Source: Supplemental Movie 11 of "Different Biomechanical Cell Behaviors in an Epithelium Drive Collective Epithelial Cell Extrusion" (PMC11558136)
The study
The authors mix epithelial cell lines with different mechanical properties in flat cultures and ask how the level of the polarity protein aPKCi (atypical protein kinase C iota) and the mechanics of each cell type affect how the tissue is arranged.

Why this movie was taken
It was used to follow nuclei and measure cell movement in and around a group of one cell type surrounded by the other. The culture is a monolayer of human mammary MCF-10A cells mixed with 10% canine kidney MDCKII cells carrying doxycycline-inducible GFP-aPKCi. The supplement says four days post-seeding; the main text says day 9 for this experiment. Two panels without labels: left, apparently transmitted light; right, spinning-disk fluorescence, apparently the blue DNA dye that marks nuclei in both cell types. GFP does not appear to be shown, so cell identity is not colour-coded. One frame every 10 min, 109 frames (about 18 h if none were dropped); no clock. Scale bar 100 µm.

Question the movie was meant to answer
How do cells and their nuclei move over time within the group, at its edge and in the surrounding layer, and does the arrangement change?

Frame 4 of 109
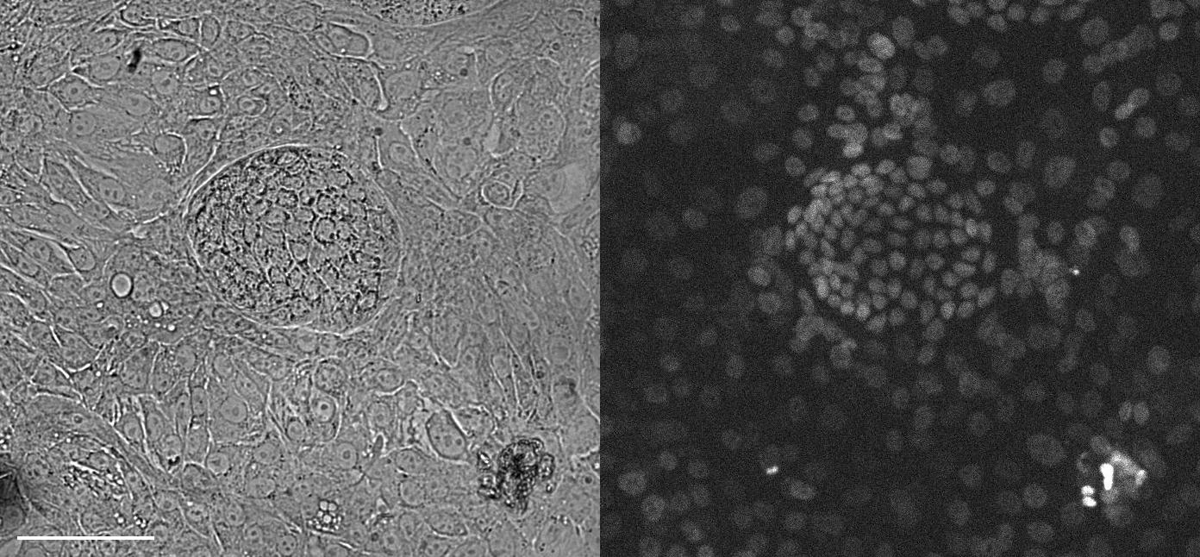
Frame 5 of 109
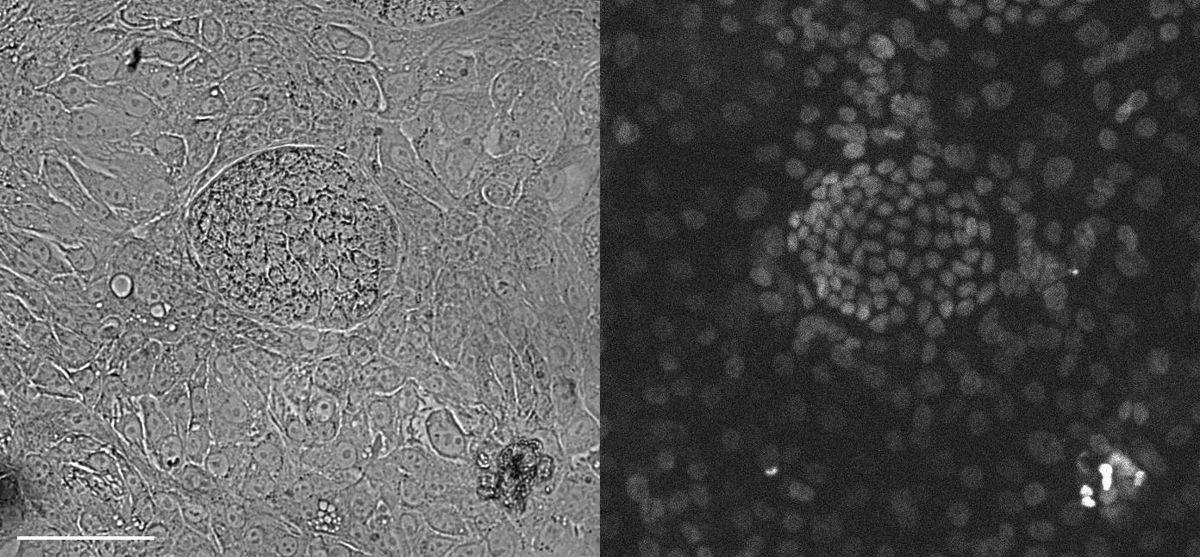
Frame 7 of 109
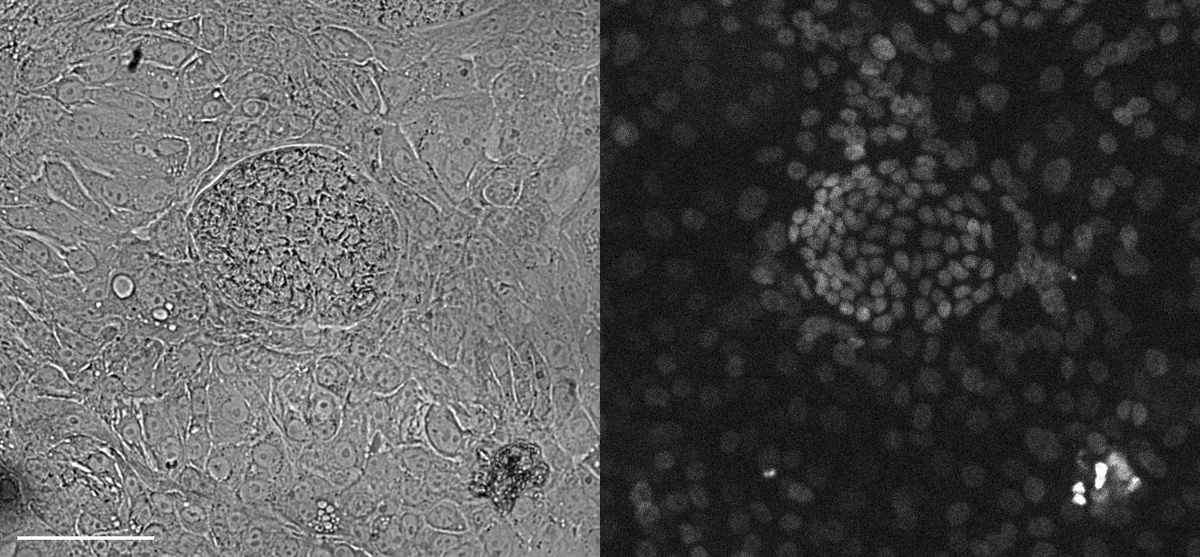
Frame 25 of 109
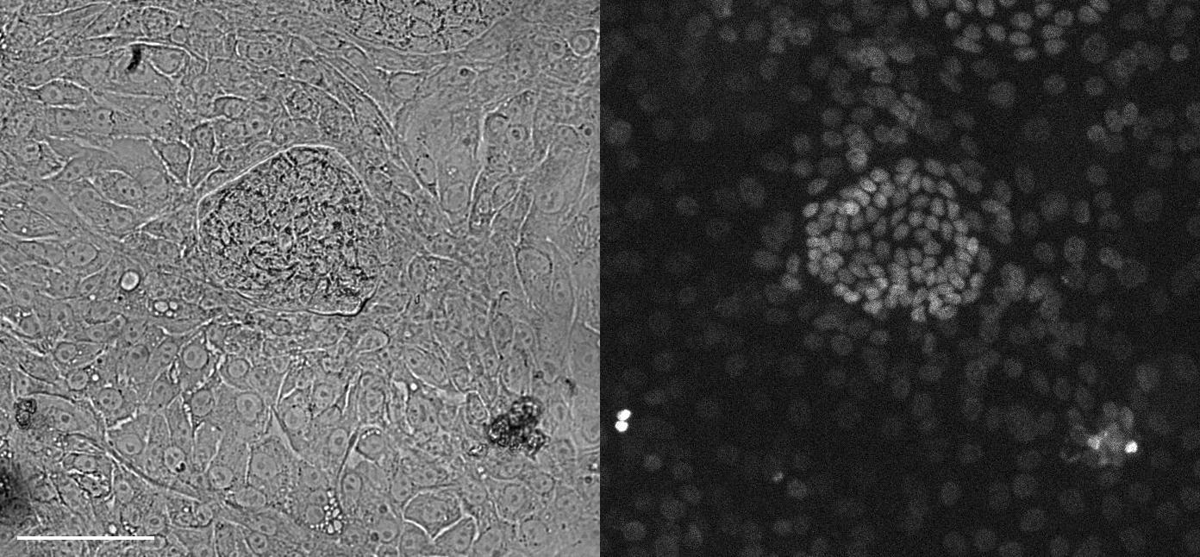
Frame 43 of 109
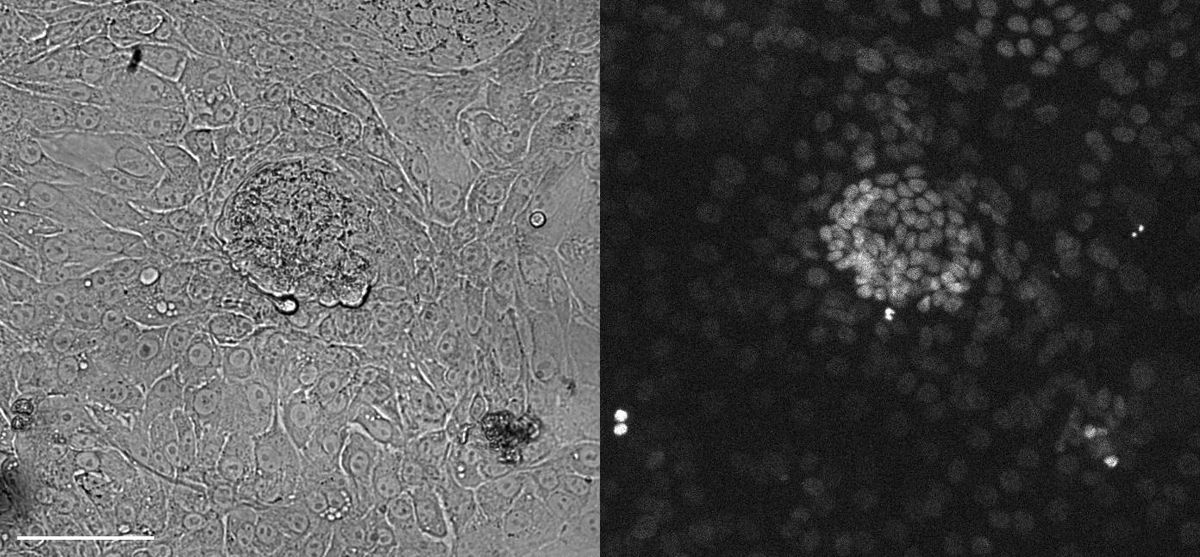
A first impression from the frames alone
The island turns as one body, reverses, and stops as it crowds. The frames show the island's nuclei swinging together by about 15 degrees, returning most of the way, then staying nearly still while the island shrinks. The kymograph shows nuclear tracks bending in opposite directions before they flatten. Confined MDCK sheets are known to rotate together [PMC9943890], but here the confinement would be a living epithelium, not a fixed pattern. A torsional, partly elastic link to the ring, wound up and then released, could explain the return as well as a polarity reversal could. The turn also overlaps the shrinkage, so rotation and contraction may share a driver.

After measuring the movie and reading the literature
A cell island turns, reverses, then slows
In one movie, a round island of kidney cells inside a breast-cell layer turned about 12 to 18 degrees one way over 100 minutes and nearly as far back over the next two hours while the surrounding ring stayed almost still, then slowed strongly as it crowded; the paper's own plot of this movie appears to have its time and distance axes swapped, which would hide the reversal.

Untested first: nobody marked divisions, forces or polarity in this movie, so what makes the island change direction is not known. The motion itself is clear, in one island.

In tracked nuclei the island rotated 11.6 degrees clockwise from frame 13 to 23 and 15.7 degrees back by frame 35. Optical flow gave 18, then 14-16 degrees, in both the DNA and transmitted-light panels, more than in any of 76 patches elsewhere. The ring followed by about 2 degrees and distant nuclei by less than 1, which excludes drift. Core and rim turned together only in these frames; earlier the core turned alone. Afterwards the island slowed rather than stopped, creeping about 10 degrees over frames 54-99.

I favour active collective rotation that switches direction and is slowed by crowding, at about 60%. The return built up slowly, peaking seven frames after the turn, and the core had switched before any winding. Against this, the two angles nearly match, as a spring would give, and the return coincides with the strongest contraction, a sideways shift and a lifting edge. Uneven contraction could drive the return.

Reversals exceeded control patches in 1 of 2 other movies measured: a young island in Movie 3, followed by hand, reversed repeatedly; Movie 8 did not.

The paper reports transient rotation in this movie and later jamming; I found no mention of the reversal. Fig. 3I shows a positive and a negative block side by side along 'radial distance'. As labelled, that means opposite flows at two radii at once, and the movie does not contain them: speeds in those boxes are near zero. Read as time, stretched 1.7-1.8 fold, the same blocks fall on the forward and return swings at about +7 and -5 to -6 um/h. The stretch had to be fitted, and swapping without it fails, so both a swap and a wrong scale are needed. The labelled 400 um also exceeds the visible field. I judge swapped axes likely, without the authors' data to prove it. Shear at the interface survives in a weaker form: the island turned against a nearly still ring.

Rotation and direction switching of epithelial groups are known (which cites Siedlik 2017, not opened). What is left is a measured reversal in one living-confined island and a probable correction to one published plot. Tracking many islands with divisions marked, and cutting the ring during the forward swing, would separate switch from spring.

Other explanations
1. Elastic wind-up and release (about 18%). FOR: similar angles; ring and island speeds correlate 0.57, so there is some coupling. AGAINST: slow build-up of the return; the ring takes up only about a tenth of the angle. Attachment to the substrate as the spring, or an active elastic oscillator, is not excluded.
2. Uneven contraction or edge release driving the return (about 20%). FOR: most contraction in frames 23-35; island shifts right at about 2 px/frame in frames 23-26; a raised edge at lower right is visible from about frames 20-24. AGAINST: does not explain the forward swing.
3. Drift, registration or frame artefact (under 2%): still far field, patch controls and two channels agree.
4. Island and ring counter-rotating, as Fig. 3I reads when taken as labelled: not seen. Forward swing, island +7.6 and ring +1.6 um/h; return, island -5.4 and ring +0.15, which is effectively still.

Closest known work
Nearest opened: PMC9943890 (T84 colonies, opened in passages). Free colonies rotate; it cites Siedlik 2017 (PMC5474845, not opened) for cell division inducing and switching coherent rotation in bounded groups, and mentions direction switches in confluent MDCK. Same: collective turning and switching of direction in epithelial groups. Differs: no second living epithelium, no contraction towards a spheroid.
Source paper PMC11558136 (opened): transient rotation in this movie, reversal not stated.
Leads only, not opened: PMC6697349 (sustained oscillations of epithelial sheets), PMC4686989 (model of rotation under confinement; abstract opening seen).
Left as new: a measured reversal in 1 island confined by a living epithelium, and the likely axis swap in Fig. 3I.

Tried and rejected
Rejected: drift or registration; chance local motion (76 patches); Fig. 3I as labelled, including free scales and offsets. Came out against or unclear: Movie 8 no rotation above controls; whole-image rotation match inconclusive; axis swap without rescaling does not fit. Not run: division count, Movie 4 islands, the second island at the top right of the field.

